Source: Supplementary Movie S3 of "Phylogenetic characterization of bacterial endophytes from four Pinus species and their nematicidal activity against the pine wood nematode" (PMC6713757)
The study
The authors isolate bacteria living inside the needles, stems and roots of four Pinus species in Korea, and test ethyl acetate extracts of their cultures in vitro on eggs, L3/L4 juveniles and adults of the pine wood nematode Bursaphelenchus xylophilus.

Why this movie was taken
It belongs to the egg test, in which about 100 eggs per well were kept in water, solvent (3% DMSO in methanol), abamectin or a bacterial extract. This one is the abamectin well (1,000 ppm), a commercial nematicide used as a reference control; readings were taken after 24 h of treatment. Single panel, grey-scale transmitted light, no stain or fluorescent marker. The printed clock runs from 00:00 s to 00:06 s over 7 frames, apparently 1 s apart, so the clip is a short look and not the whole treatment. Scale bar 100 µm. The treatment is known from the file order and caption; no label in the frames gives it.

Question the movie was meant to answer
What state are the eggs in after this treatment, and is there any movement inside them or hatching?

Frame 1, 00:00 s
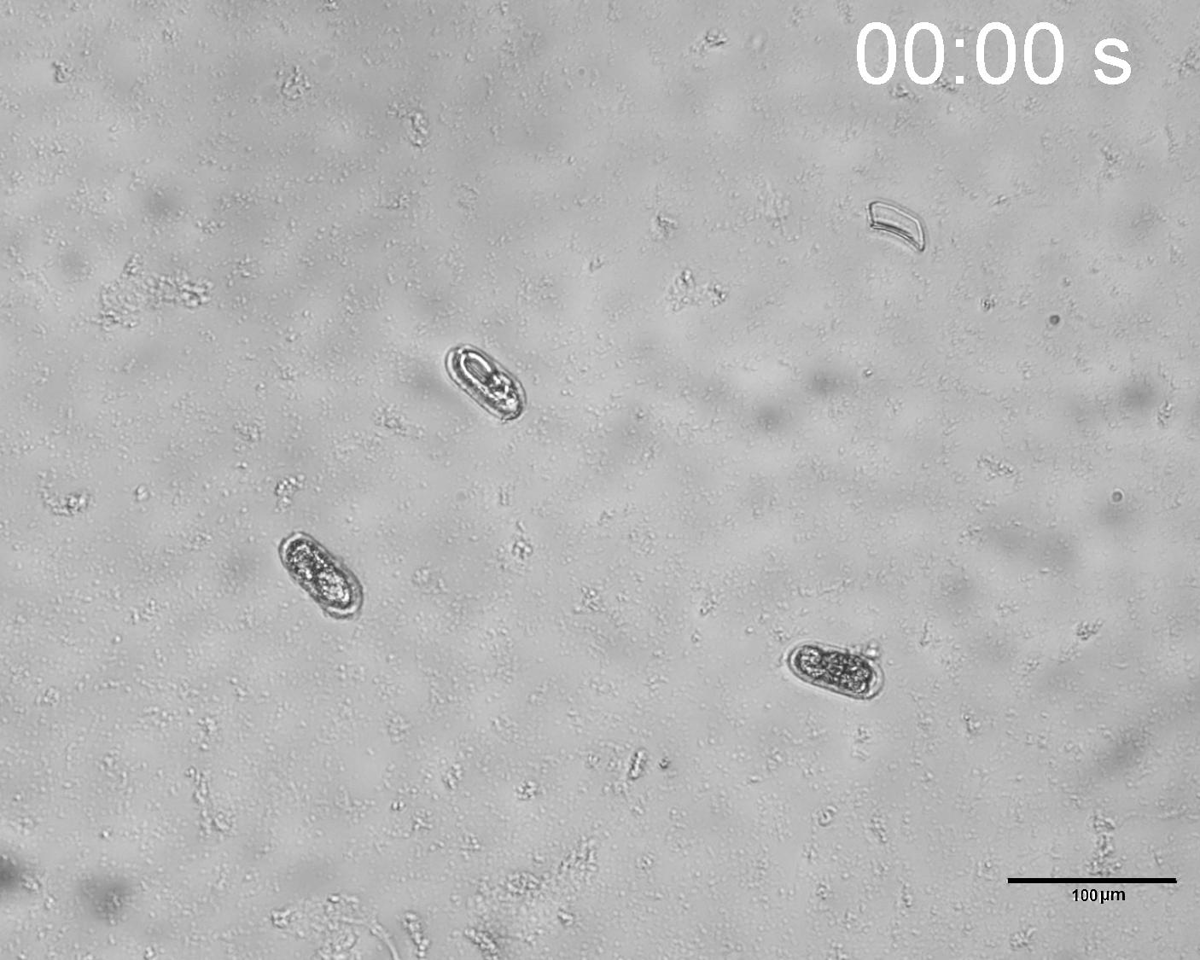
These are eggs of the pine wood nematode, each holding an embryo inside a chitinous shell. In other nematodes a separate lipid-rich permeability barrier beneath the shell keeps out most small molecules (PMC5603424). Normally the embryo cleaves, elongates, begins to twitch once nerve and muscle work, moults once inside the shell and hatches as a second-stage juvenile; in this species that takes roughly a day or slightly more at about 25 °C. Abamectin opens glutamate-gated chloride channels, silencing nerve and muscle, so it should paralyse a late embryo if enough gets in. In this species 10 µg/mL cut hatching within 24 h from 91% to 44% (PMC5533787), so the shell is not a complete protection. Younger embryos without working muscle would have to be harmed in some other way.

In this well, reportedly after 24 h of treatment, the three eggs in focus remain unhatched, with shell outlines that look continuous, each about 57-61 µm long. Two hold dark, coarsely granular contents with no clear worm, and clear fluid separates the embryo from the shell, especially at one pole. This suggests arrested or degenerating embryos, though yolk-rich younger embryos can also look granular. The third is clearer, with a smooth loop at one end and granules at the other: perhaps a folded juvenile, perhaps a vacuolated, dying embryo. The clear angular object nearby cannot be confidently called an empty shell. One frame cannot show whether anything moves; the next seconds test that.

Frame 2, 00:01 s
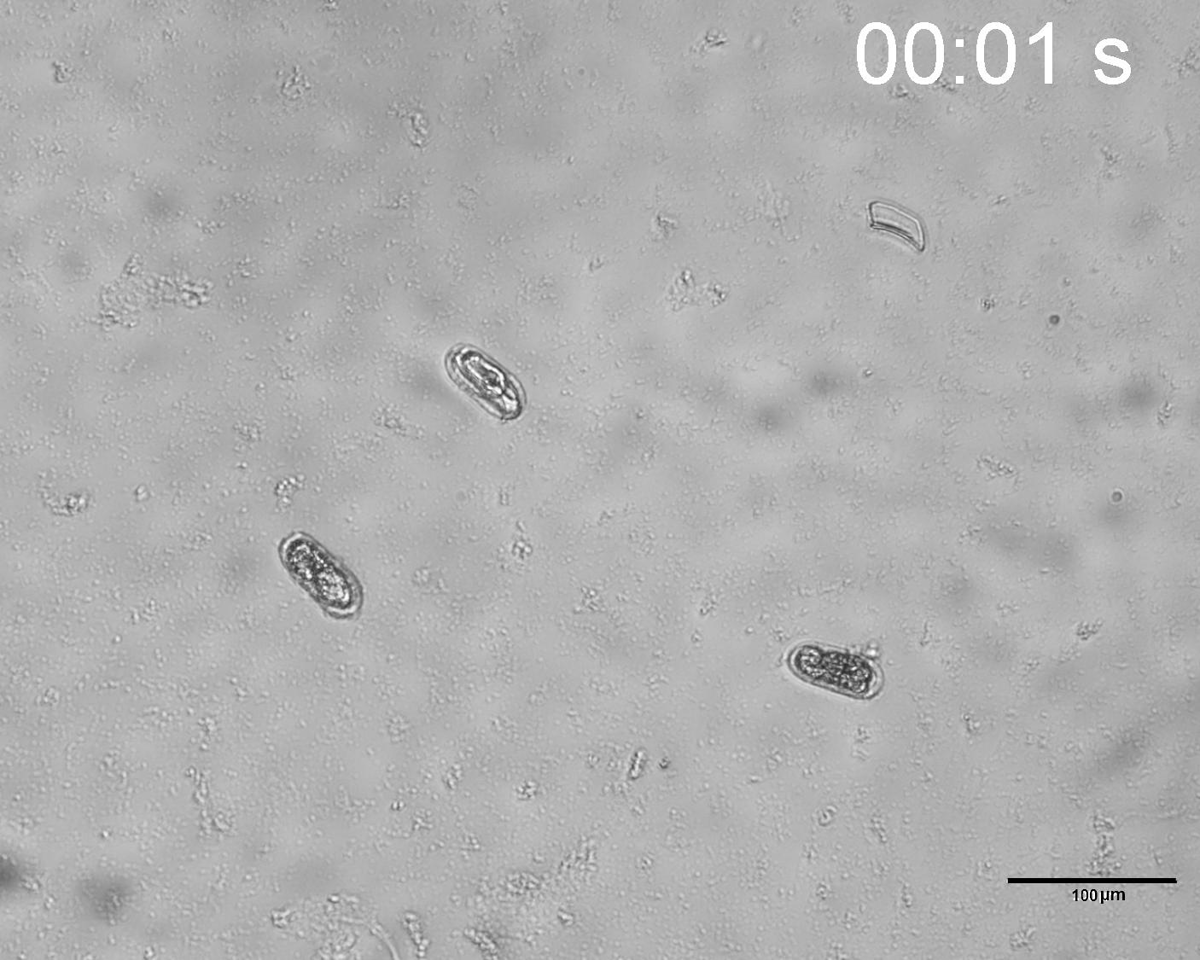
The clearer egg holds a living, muscular worm: within one second the smooth loop at one end narrows and refolds, and the granular region at the other end is replaced by smooth, elongated folds. The shell and everything around it keep their place and sharpness, so this is the folded body sliding past itself, not drift or refocusing. A change this large and fast needs body-wall muscle contracting under nervous control, so the vacuolated, dying embryo I offered earlier now looks unlikely.

This worm is therefore not fully paralysed, although the well holds abamectin. The change is about as large as the largest one-second rearrangements of worms in the water and solvent eggs, so there is no sign of weakening in this step. The permeability barrier may have kept the drug inside below a paralysing dose, but a worm with low sensitivity would move in the same way, and nothing here measures the drug. The shell stays closed, so this is movement before any hatching.

The two granular embryos do not visibly change. That fits arrest or death, but also a stage before working muscle, and one second is too short to decide.

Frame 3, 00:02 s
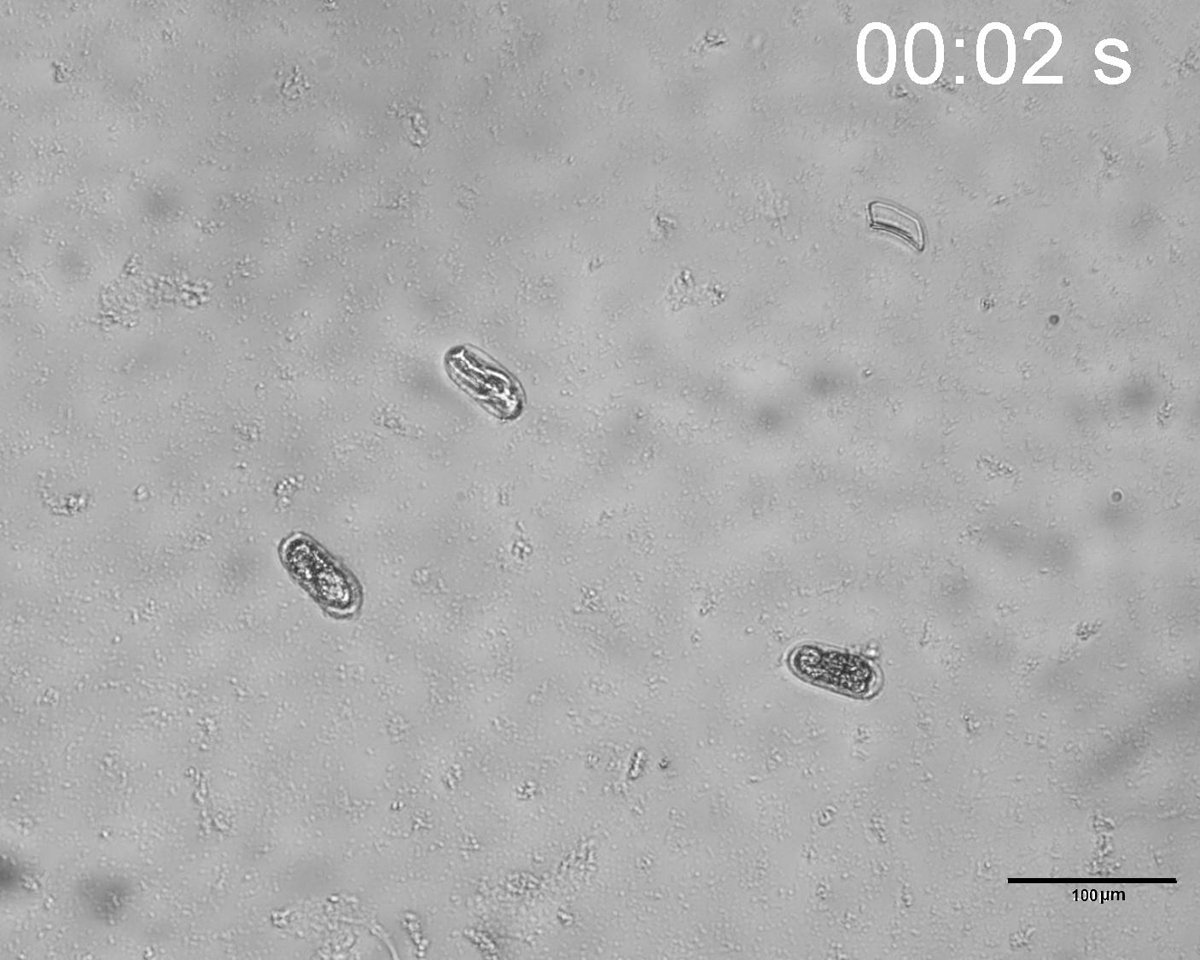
The juvenile in the clearer egg keeps moving, so its neuromuscular system is contracting repeatedly rather than giving one isolated twitch. The rounded inner loop seen a second ago has gone. Its body now lies in narrower, mostly lengthwise folds, pressed into the pole where the loop had been, and a clear fluid space has opened along one flank toward that end. Reshaping a folded worm this quickly needs muscle to contract on one side while the other relaxes, and abamectin acting fully on its chloride channels should suppress that. The repeat strengthens the case against full paralysis, but cannot tell a low dose inside the shell from reduced sensitivity at this stage. The shell does not bulge or open, so the fluid is simply redistributed around the shifting body, and hatching has not begun.

The two granular embryos keep the same internal pattern and the same fluid gap at the pole. They show no muscle activity over two seconds, which still cannot separate death from an early or quiet stage.

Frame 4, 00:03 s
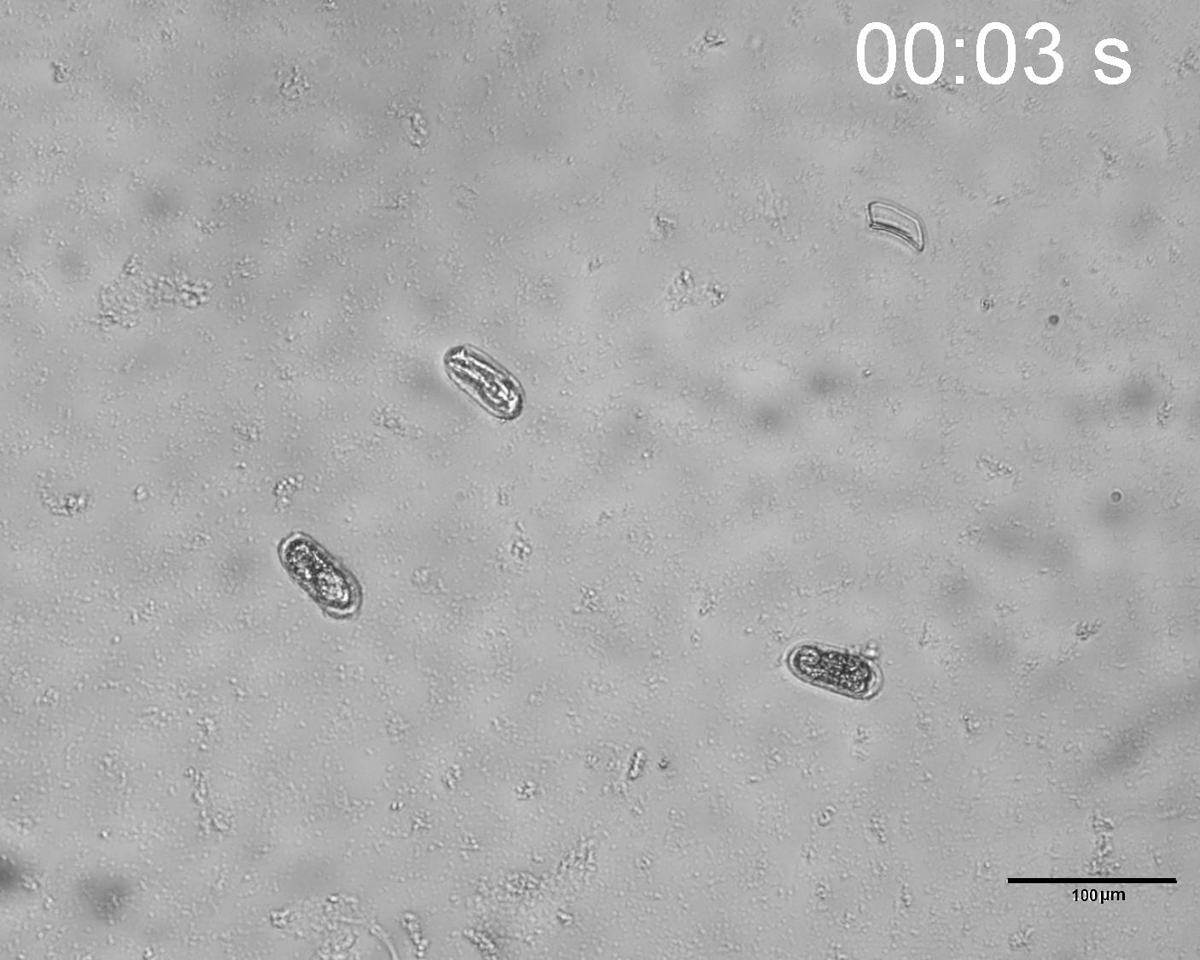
The juvenile in the clearer egg is still working its body muscles. Its folds, kinked across the middle a second ago, now run straighter and more nearly parallel along the egg, and the clear space beside them has changed shape. This is nearly as large a rearrangement as the one before, strongest in the middle of the body, so the worm straightens a bend rather than merely settling. Single frames a second apart cannot give its rhythm. The shell keeps its outline, with no sign of a breach.

The granular egg with the debris at its side shows no internal movement: a rounded lobe at one pole and the fluid gap at the other both stay put. That lobe could be a bend of a folded embryo. If it is one, its stillness would fit paralysis, death or a quiet spell. The other granular embryo shows no clear displacement.

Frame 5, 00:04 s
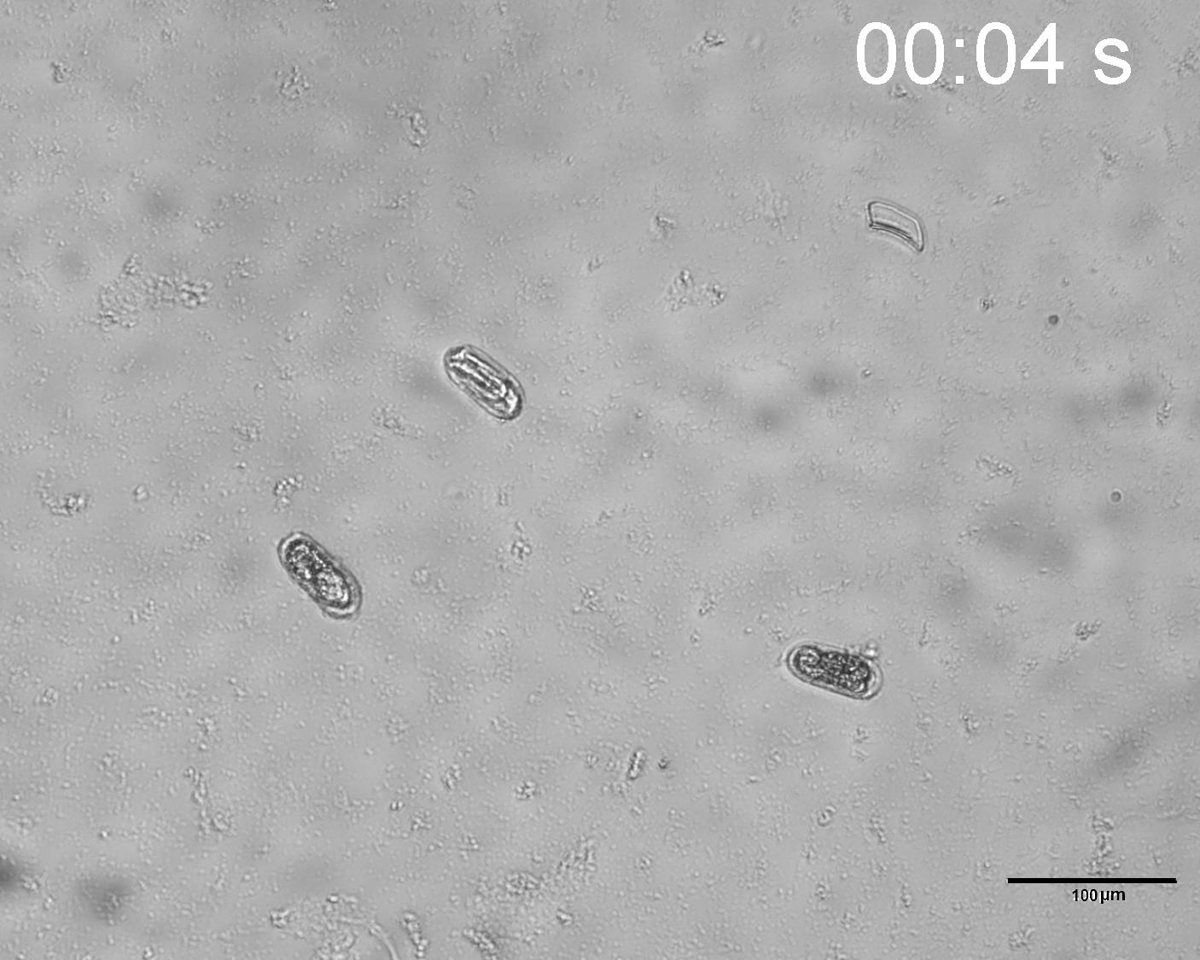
The juvenile in the clearer egg draws part of its body back from one pole: a blunt inner turn has now formed near that end, opposite the end that held the loop at the start, and clear fluid lies between it and the outer fold. The folds are also more evenly parallel through the middle. Muscle contraction has thus changed its posture in every interval so far, which argues against a rare, dying twitch. This step is somewhat smaller than the earlier ones, but it need not mean fatigue or deepening abamectin paralysis, because a worm bending back and forth can be caught in similar postures a second apart. Its shell stays closed, and neither localised probing nor a breach is visible, so nothing yet points to hatching.

Both granular embryos hold their internal pattern, including the rounded lobe and fluid gap in the egg with attached debris. Stillness beside an active neighbour suggests that embryos in this well differ in stage, viability or drug exposure, but cannot say which.

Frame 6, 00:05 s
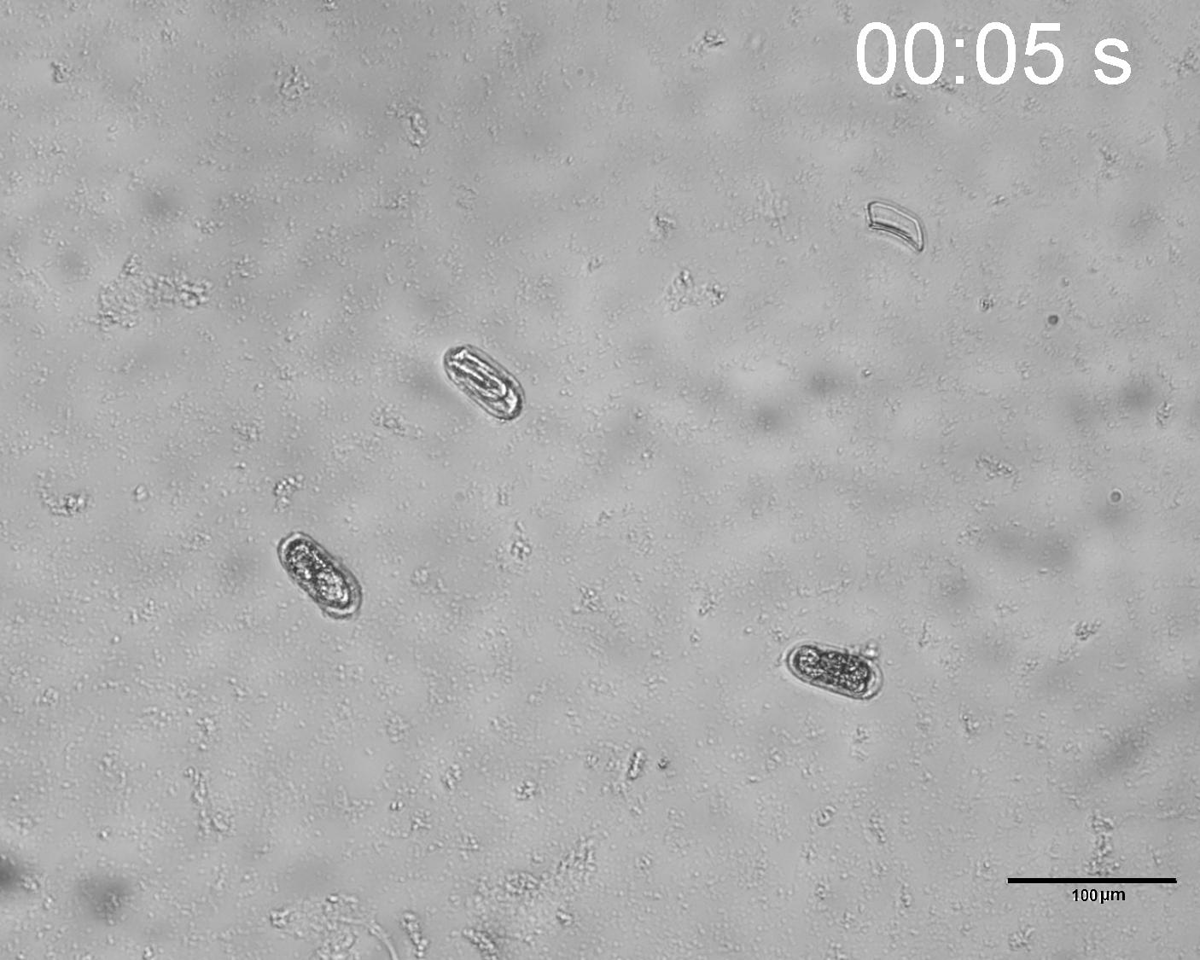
The juvenile in the clearer egg almost pauses. The inner turn formed a second ago stays where it was and only becomes rounder, still nested inside the outer fold with clear fluid beyond it, and the long parallel folds persist. This is the smallest change so far, well below the earlier ones, yet clearly more than in its still neighbours, so some muscle is probably still active. A lull could be abamectin beginning to tell, but one worm in the solvent control lies as quietly for three seconds and then moves strongly, and active embryos of another nematode also break their movement with short rests (PMC4177371). An ordinary rest therefore needs no drug effect. I cannot tell head from tail, so the turn need not be the head probing for an exit. The shell keeps its shape and stays closed.

Both granular embryos remain still: the lobe and polar fluid gap in the egg with attached debris are unchanged. A blurred, round particle drifts past at another depth at a few tens of micrometres per second without changing form, so it is not evidence of a hatched juvenile swimming.

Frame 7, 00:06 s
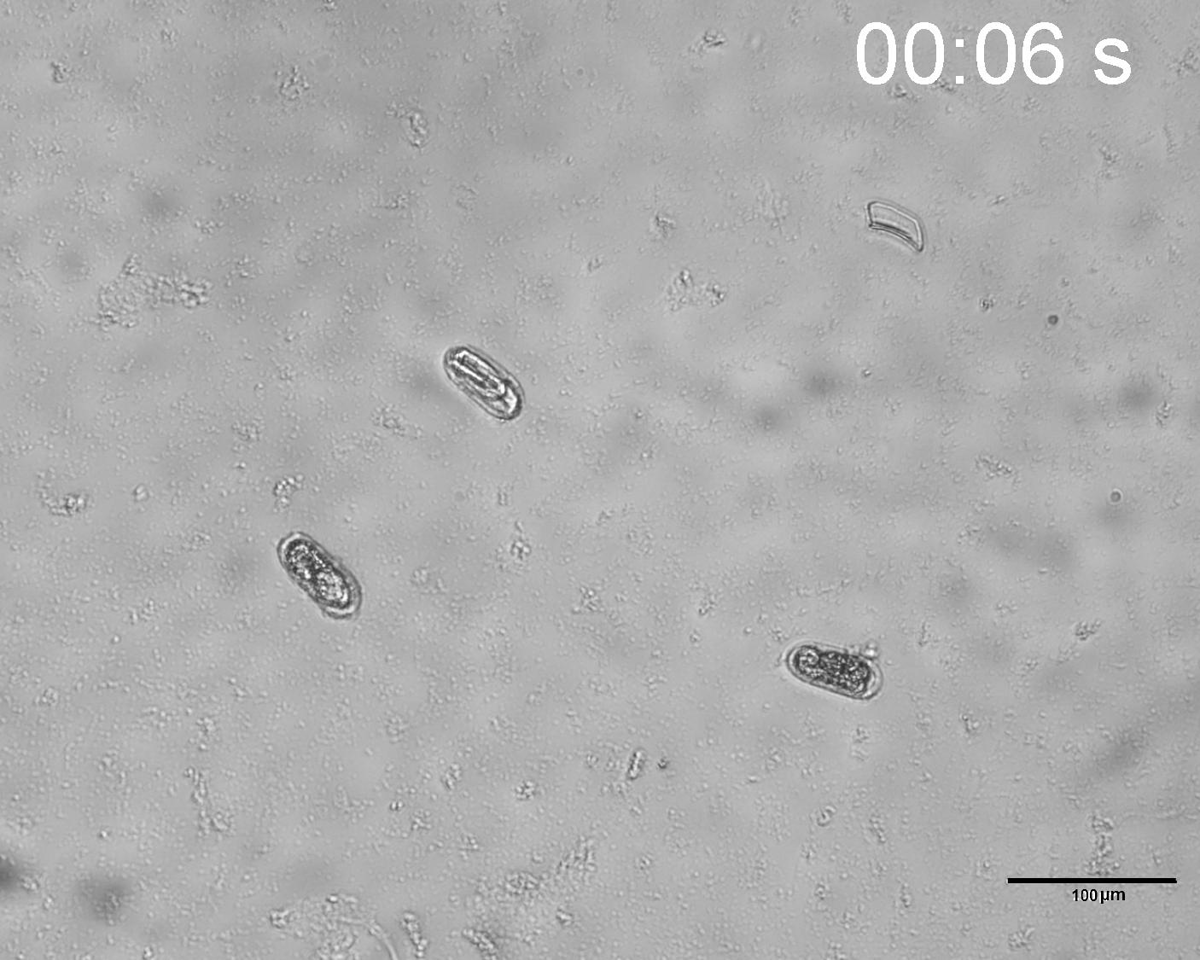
The worm in the clearer egg is still moving in the last second, though only slightly. The inner turn near one end holds its place, while the folds toward the opposite end shift sideways and take a rounder end, so the small movement has passed to another part of the body. Its body wall muscle has therefore kept working through the six-second clip, strongly in the first three seconds and weakly in the last two, so this animal is alive and not fully paralysed in abamectin. Limited drug entry and low sensitivity would look the same. I have called it a juvenile, yet the moult inside the shell cannot be seen, so "late embryo or unhatched juvenile" is safer.

Both granular embryos end as they began, with the same lobe, granules and fluid gaps. Six still seconds cannot separate death from arrest, paralysis or a stage before muscle works. No shell opens, so the clip shows movement in one of three focused eggs and no hatching. The authors' counts, 31% hatched with abamectin against 100% in water and 95% in solvent, show the loss of hatching that this short view cannot.

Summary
Each nematode egg encloses its embryo in a chitinous shell, with a lipid-rich permeability barrier beneath it in other nematodes (PMC5603424). Once nerve and muscle work, the embryo twists inside the shell, and it later hatches by breaching it. Abamectin opens glutamate-gated chloride channels and so should silence a late embryo it reaches. At 00:00 s, reportedly about 24 h into treatment, three focused eggs are unhatched. The worm in the clearer one then changes posture in every one-second interval, but unequally: its smooth loop is replaced by folds at 00:01–00:02 s, these straighten at 00:03 s, an inner turn forms near the opposite end at 00:04 s, it barely changes at 00:05 s, and by 00:06 s only a slight shift of the folds away from that turn is seen. The shell stays in place and closed, so body-wall muscle is moving the animal. Too little drug may have reached its targets, or its sensitivity may be low; the movie cannot choose. The two granular embryos keep the same internal pattern and fluid gaps throughout, and may be dead, arrested, paralysed or too young to move.

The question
One of the three focused eggs contains a moving worm, two contain embryos with no detectable movement, and none hatches during the clip. The movie clearly shows movement: compare 00:00 with 00:02 s for the largest changes, and 00:05 with 00:06 s for weak activity at the end. It answers the state of the eggs only partly. The active worm is alive and not fully paralysed, so the authors' caption of arrested embryos fits two of these eggs but not the third. Six seconds of stillness cannot establish death. In the control clips all six eggs examined, four in water and two in solvent, hold moving folded worms and none is granular and still, which makes the two granular eggs here look like an effect of treatment, though so few eggs prove little. The captions give hatching of 31% with abamectin, 100% in water and 95% in solvent; yet the water clip itself shows unhatched eggs, so the clips need not have been filmed when those counts were made.

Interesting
First, bending persists at 1,000 ppm, and at its strongest matches the control worms. The movement is certain; its cause is open. In this species 10 µg/mL already cut hatching to 44% (PMC5533787), so the shell cannot be a complete barrier, and the authors report that 20% of juveniles, which have no shell, were not scored dead or paralysed at 1,000 ppm. Light is another possibility, because UV or blue light rouses ivermectin-paralysed worms of another species (PMC13110406), but the lamp is unknown. Compare intact eggs with eggs whose shells have been permeabilised, measure abamectin inside, expose freshly hatched juveniles, and film in red light.

Second, a mover and two still embryos share one well. They may differ in stage, viability or drug entry, and I cannot rank these. The mover's own activity falls over the clip; a solvent-control worm rests for three seconds and resumes, so a longer film is needed to tell rest from failing muscle. Use eggs laid within a short window, film them from laying through treatment, then wash out the drug: resumed development or hatching would exclude death, and a dye that enters dead cells, with shell permeability checked, would help identify it.

Third, the still egg with attached debris has a rounded lobe at one pole and fluid at the other. This could be a bend of a folded, granular embryo, perhaps paralysed, or a younger or degenerating one; my confidence is low. Focus through the egg at higher magnification, label nuclei and muscle, and compare with untreated embryos of known age.

